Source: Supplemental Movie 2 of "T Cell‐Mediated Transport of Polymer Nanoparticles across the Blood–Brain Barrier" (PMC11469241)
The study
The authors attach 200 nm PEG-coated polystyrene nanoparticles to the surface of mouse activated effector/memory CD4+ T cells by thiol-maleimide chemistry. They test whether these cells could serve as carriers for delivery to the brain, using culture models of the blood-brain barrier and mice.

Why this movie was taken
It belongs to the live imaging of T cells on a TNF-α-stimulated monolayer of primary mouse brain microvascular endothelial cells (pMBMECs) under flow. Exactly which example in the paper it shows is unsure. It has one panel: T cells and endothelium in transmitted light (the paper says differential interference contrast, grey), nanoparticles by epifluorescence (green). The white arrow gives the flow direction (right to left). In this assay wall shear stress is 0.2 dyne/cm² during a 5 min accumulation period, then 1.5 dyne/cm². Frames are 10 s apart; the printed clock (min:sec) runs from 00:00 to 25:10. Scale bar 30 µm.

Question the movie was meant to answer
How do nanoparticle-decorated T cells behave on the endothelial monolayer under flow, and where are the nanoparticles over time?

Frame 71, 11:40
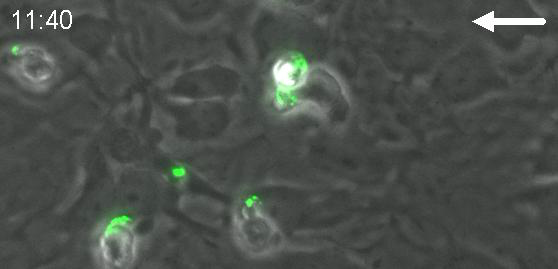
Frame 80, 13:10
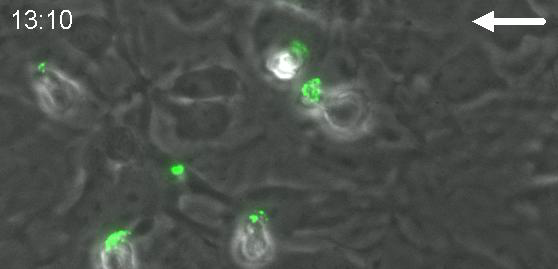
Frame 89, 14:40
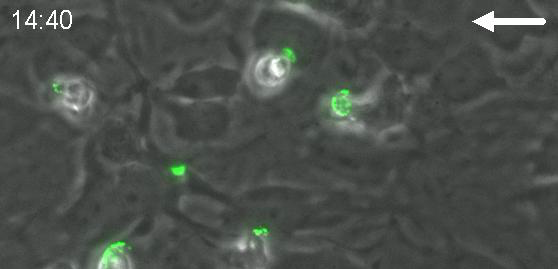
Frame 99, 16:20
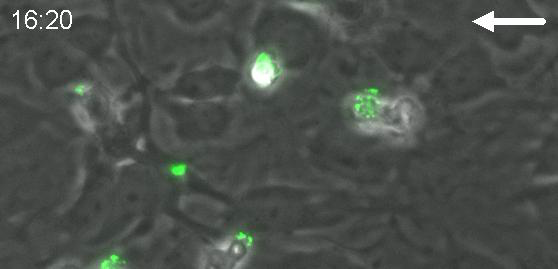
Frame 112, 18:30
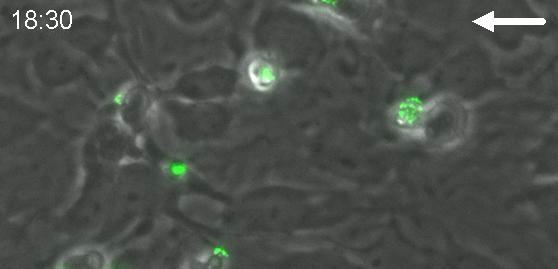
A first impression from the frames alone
Nanoparticle cargo stays at the crossing site for over 14 minutes after the body has moved away. Seen: from about 10:50 the cluster holds almost the same place to 25:10, while the granular body stays separate. Every other identifiable cluster follows a cell body. Inference: diapedesis may strip particle-rich membrane or strand the uropod, or the endothelium may hold the particles. This bears on delivery, because a T cell could cross while its cargo stays at the barrier.

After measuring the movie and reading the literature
T cell's nanoparticle-loaded tail probably stays behind
In one cell of this movie the bright cell body disappears at the blood-vessel lining while its nanoparticle-laden rear stays fixed for about 13 minutes, probably a torn-off tail, a kind of cargo loss the paper itself already reports.

Whether membrane broke, and at what height the remnant sits, cannot be tested in this single unlabelled view. What is seen, in 1 cell, is this. A decorated T cell on brain endothelium carries its particles at the rear. From about 10:10 to 11:30 its bright body vanishes: bright area around the green cap goes from about 300 pixels at frame 62 to 55 at frame 66 and near zero from frame 70. The cap slides about 4 µm, then stays fixed; from frame 75 to 152, 12.8 minutes, its net shift is 0.3 µm. The endothelium is steady and frames are not repeated, while the five other clusters followed travel 13-70 µm (rough values). The observation stands, with about 13 rather than over 14 minutes of immobility.

A grey, granular shape without a halo appears about 20 µm to the left while the bright body is shrinking. In this assay that is the look of a T cell beneath the endothelium. The likely reading is that the cell crossed and left its loaded tail. Movie 11, labelled by the authors as a T cell losing its functionalized uropod, ends the same way, with a motionless cluster and a dark remnant. In Movie 1 the cargo travels about 20 µm with the cell, and in Movie 6 the incompletely crossed cell keeps a bright uropod. Detachment is the featured event in 1 of the 5 other movies, and dropped cargo in another.

Several measurements limit this. A thread search that detects the neck in Movie 11 found no dark thread here at any time after the bright body vanished, so body and cluster were never seen joined; its bright score rose above the null at frames 90 and 120, so a thin connection remains possible. The gap changed more than control endothelium, a region vacated by a neighbour changed as much as the granular body, and a simpler test missed that body. That it is the same cell is inferred from time and place. I put stranding with probable detachment at about 70%.

The paper already reports this route: uropod detachment with particles left behind (Fig. S12), cargo dropped below the monolayer (Fig. S11), shed particles on the monolayer (Fig. S6) and 9- to 13-fold payload loss in static crossing. This movie illustrates crawling (Fig. S7) and its arrows follow another cell. Deposition or retention of the rear at vessel walls is also described in neutrophils. What is left is one more example; how often it happens per crossing is not known from these chosen movies.

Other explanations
1) Incomplete diapedesis, uropod still tethered or body flat and unseen (about 13%): for, 18% of decorated cells are classed incomplete (Fig. 9), and the gap is not shown to be empty; against, in the labelled incomplete cell a bright uropod persists (Movie 6), here none does. 2) Cargo carried under the endothelium, then dropped (S11 type, about 9%): for, height unknown; against, the cluster halts within about a minute of the bright body vanishing. 3) The cell died or detached leaving debris, and the granular body is another cell (about 8%): for, no neck was seen; against, gradual shrinkage as the granular shape appears. 4) Endothelial capture or uptake: untested and compatible with the main reading and with rivals 1 and 2. 5) Drift or frozen frames: rejected.

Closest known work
Nearest: PMC11469241 (source, opened): same assay, cargo and event type (Fig. S12); what is left is one more cell, with no neck seen. PMC6456621 (opened at passages): neutrophils elongate and deposit microparticles at the trailing edge during extravasation; different cell, in vivo, no synthetic cargo. PMC10431918 (opened at passages): the neutrophil uropod stays trapped at the basolateral side of the vessel wall and CD31 favours detachment; no cargo. PMC13694715 (not opened, abstract opening only): GPR84 and uropod de-adhesion.

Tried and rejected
ROI brightness/SD for the granular body failed; change from baseline is confounded by neighbours. Gap as 'plain endothelium' withdrawn: change above control. Thread search: dark result negative with a working positive control, bright result mixed. Fluorescence as particle count rejected for saturation. Long-range cluster links merge. Drift and repeated frames rejected. Migrasome reading: only reviews and other cell types found, no test possible.

